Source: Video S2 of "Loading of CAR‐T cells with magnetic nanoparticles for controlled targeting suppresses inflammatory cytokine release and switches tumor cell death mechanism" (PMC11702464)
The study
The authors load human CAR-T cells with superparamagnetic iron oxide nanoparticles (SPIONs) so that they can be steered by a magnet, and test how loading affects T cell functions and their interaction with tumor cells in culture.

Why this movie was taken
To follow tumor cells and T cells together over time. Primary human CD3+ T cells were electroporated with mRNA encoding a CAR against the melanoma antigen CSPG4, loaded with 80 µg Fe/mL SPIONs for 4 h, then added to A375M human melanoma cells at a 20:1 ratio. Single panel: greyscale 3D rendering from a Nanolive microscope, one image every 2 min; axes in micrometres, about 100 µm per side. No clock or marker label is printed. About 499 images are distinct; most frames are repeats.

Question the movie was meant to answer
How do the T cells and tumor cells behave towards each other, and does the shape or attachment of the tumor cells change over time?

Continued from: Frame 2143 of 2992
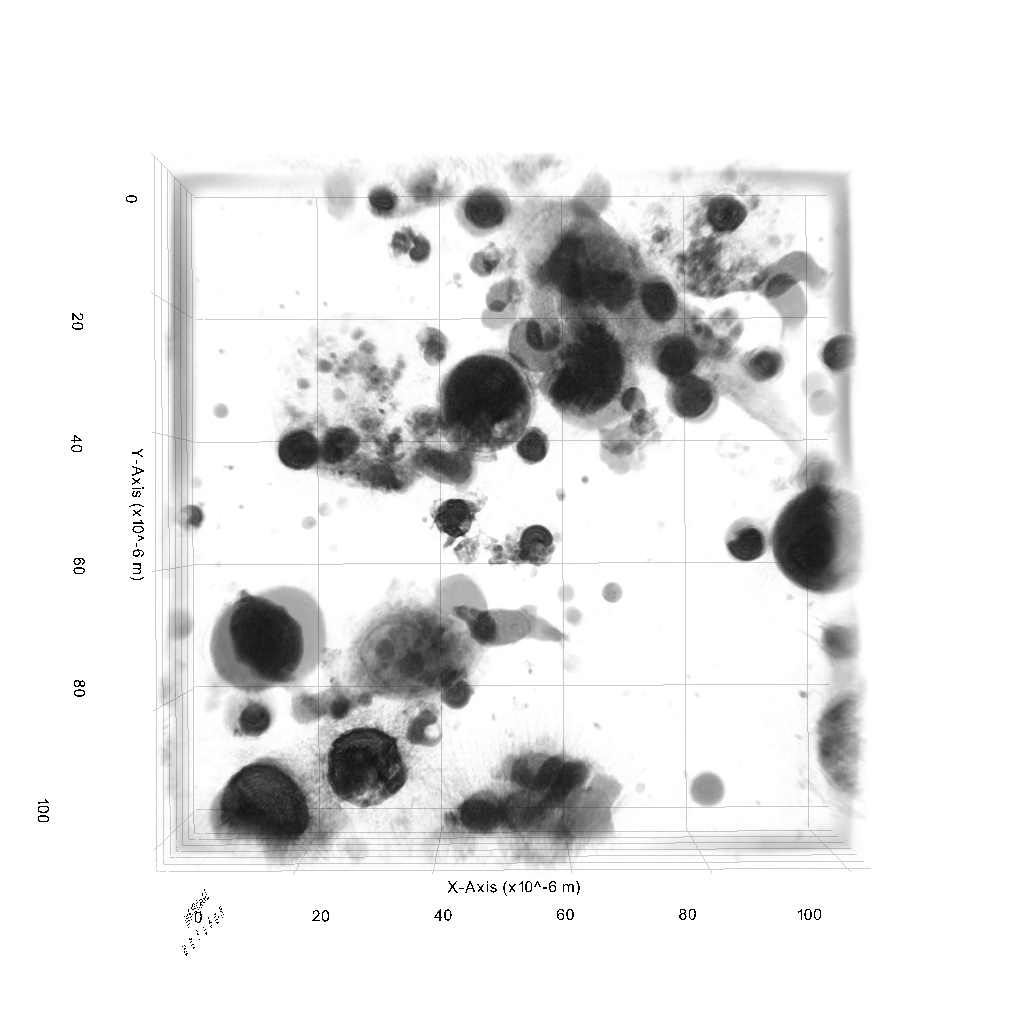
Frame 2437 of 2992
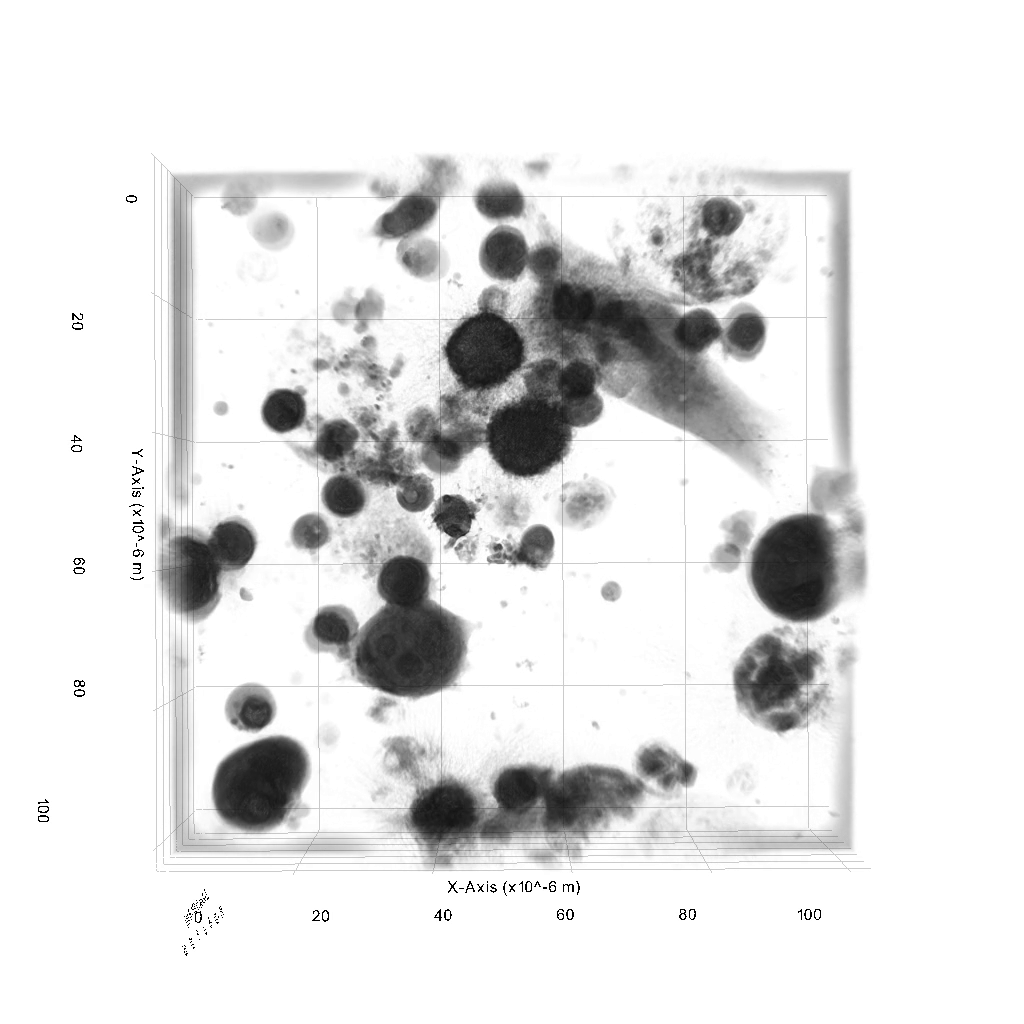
Over about 98 minutes, the recovered lower-left melanoma cell loses its spread shape again under T cell contact. Its ragged, spiky edge becomes smooth by mid-interval while a T cell sits at its flank, the tumor cell briefly tapering toward it; it ends as a compact, dense body with T cells at its top and side. Cortical contraction and adhesion loss after a CAR hit would explain this, but its nucleoli stay visible and no blebs appear, so death is not established.

The top cell stretches into a long attached spindle while T cells crawl over it, then shortens but stays broad, supporting continued viability. The central pair acquires a fringe of fine spikes yet stays round, so such spikes do not reliably predict re-spreading. Near the right edge, a body with coarse clumps and clear gaps comes into view, probably a lysing tumor cell. Most T cells are round by the end, suggesting less crawling.

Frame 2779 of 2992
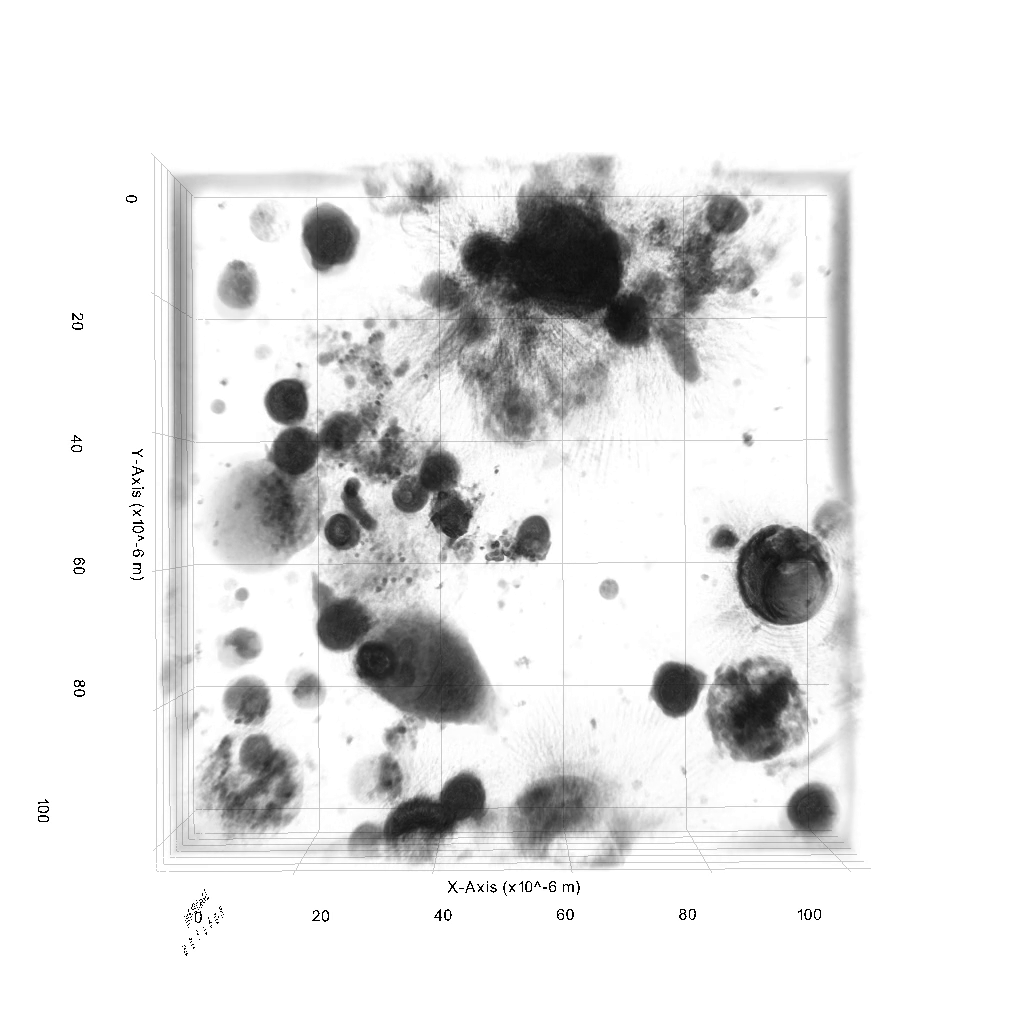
Membrane failure now spreads among the rounded melanoma cells, and the last large spread cell, the top one, finally detaches. Over about 114 minutes, the lower cell of the central pair goes first: it turns coarse and granular while raising a broad clear bubble, then persists as a pale ghost, as expected for secondary necrosis. The left-edge cell swells and pales soon after. Late on, the lower-left sphere switches from dense to coarse and granular within about 4 minutes, fast enough to suggest that its membrane gives way all at once. The right-edge sphere develops a sharply bounded clear dome, perhaps a vacuole or the start of the same process.

The top cell stays stretched beneath crowding T cells for most of the interval. Then, within about 5 minutes, it releases its long extension and contracts into a dense mass, with T cells and the other pair cell pressed against it. Fine fibres radiate around it; some may be retraction fibres, others that neighbour's spikes. Contraction after a CAR hit is likely, but lysis is not visible.

The recovered cell keeps its nucleoli and tapers without lysing. Elongated T cells reappear, so my suggestion of declining crawling was premature.

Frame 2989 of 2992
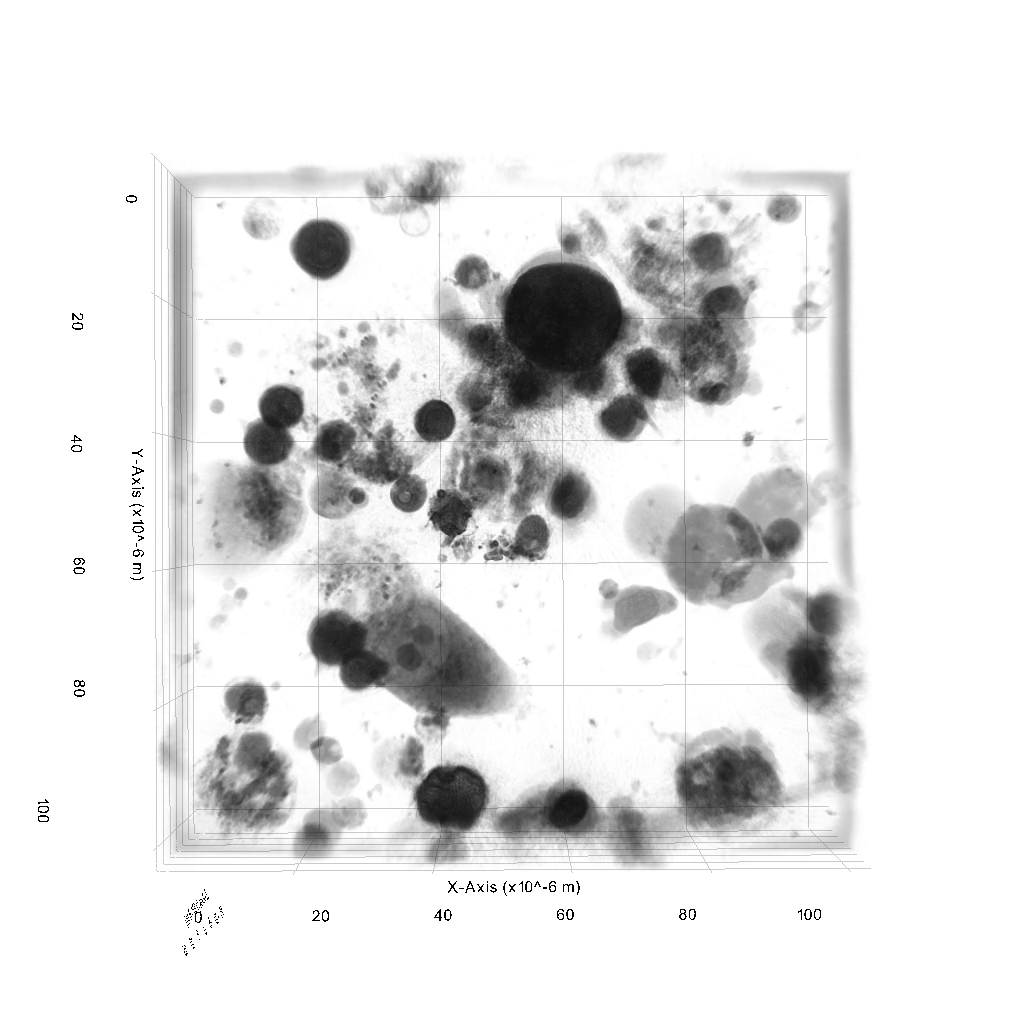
The last spread melanoma cell to detach, the top one, goes through a disruptive phase and then probably rounds up. Over about 70 minutes its dense mass first breaks into a cluster of lobes, consistent with blebbing, although many are T cell-sized. Then, within about 12 minutes, a smooth sphere some 20 µm across emerges and persists. Blebs pulled back by the cortex would explain this. The smaller, spiky pair cell lies against the sphere as a separate body, so the sphere is probably the top cell itself. Most radiating fibres fade.

The right-edge cell shrinks and crumples early, gaining pale pits and a fringe of fine spikes, yet it stays dense almost to the end, so its clear dome did not signal immediate lysis. A granular body with a clear bubble, perhaps another dying tumor cell, comes to lie beside it.

The granular ghosts persist without regaining density, supporting irreversible rupture. The recovered cell still shows nucleoli and keeps its tapered shape despite T cells at one end. Killing is therefore extensive but incomplete, while a few tailed T cells suggest continued crawling. This movie alone cannot attribute the killing to the CAR.

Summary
CAR-T cells should kill by engaging CSPG4, forming a synapse and delivering perforin and granzymes. These molecules are not visible here, so refractive index reports only shape, attachment and dry mass. At the start, melanoma cells are spread and T cells already touch several. Over the first 5 h, T cells crawl, cluster and change targets; a few tumor cells round up, while many contract and re-spread. From about 5 h, blebbing and then swelling appear, in cells that T cells had just contacted. Between 7 and 9 h, most long-attached targets detach, each within minutes, including a cell that had survived a T cell rosette. Rounded cells have different fates. The left-hand sphere formed near 7 h became a granular ghost by about 10 h, whereas the first target to round up, within the first hour, stayed a dense sphere for about 9.5 h and re-spread near 11.5–12 h. The central target, crowded by T cells near 4 h, moved up to become the top cell and detached only around 15.4 h. By 16.6 h, ghosts, dense spheres and debris dominate, with the recovered cell still showing nucleoli.

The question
The movie answers it partly. Tumor cell shape and attachment clearly change: cells are spread in frame 1, mixed in frame 589, largely contracted or rounded by frames 1327–1609, and lysed or detached in many places by frames 2017–2989. T cells contact targets repeatedly, sometimes for long periods and often moving on (frames 265–901). Contact does not reliably predict loss of attachment, and rounding does not reliably predict death. Synapses, granule release and CAR dependence cannot be seen, crowding hides some cell identities, and some frames blend two time points, so brief pale outlines are not evidence of swelling. The companion movie, probably the mock control, also contains dense, knobby bodies by about 5 h, so such forms are not unique to this condition; it has too few tumor cells for a fair comparison of killing. Attributing killing to the CAR needs counted mock fields, and judging the iron load needs unloaded CAR-T cells. The match to Video S2 is itself uncertain.

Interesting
1. Several melanoma cells contract and re-spread before later detaching (frames 691–1435). Sublethal hits could add up: in other melanoma cultures most deaths followed several perforin hits, ideally at least three spaced less than about 50 min apart, with damage repaired in between (PMC8410835). Ordinary motility could look similar. Confidence is moderate. Calcium and caspase reporters, with hits counted per target, would test this.

2. The first target to round up stays a dense sphere of about 12–14 µm for more than nine hours, grows spikes (frame 2017) and becomes a flat cell with clear nucleoli (frame 2143). Counting rounded cells as dead would therefore overestimate killing. The spikes may be filopodia used for reattachment, or a stress response, since they also appear on cells that stay round. I am fairly sure of the recovery, but not of the spikes' nature. Live actin and tubulin labels plus a viability dye would help.

3. Some small round cells, probably T cells, turn pale and granular (frames 691, 1327). This could reflect activation-induced death, iron toxicity or handling damage. Confidence in death is moderate, and low in its cause. T cell labelling and a death dye, comparing loaded and unloaded CAR and mock cells with and without targets, would separate these.

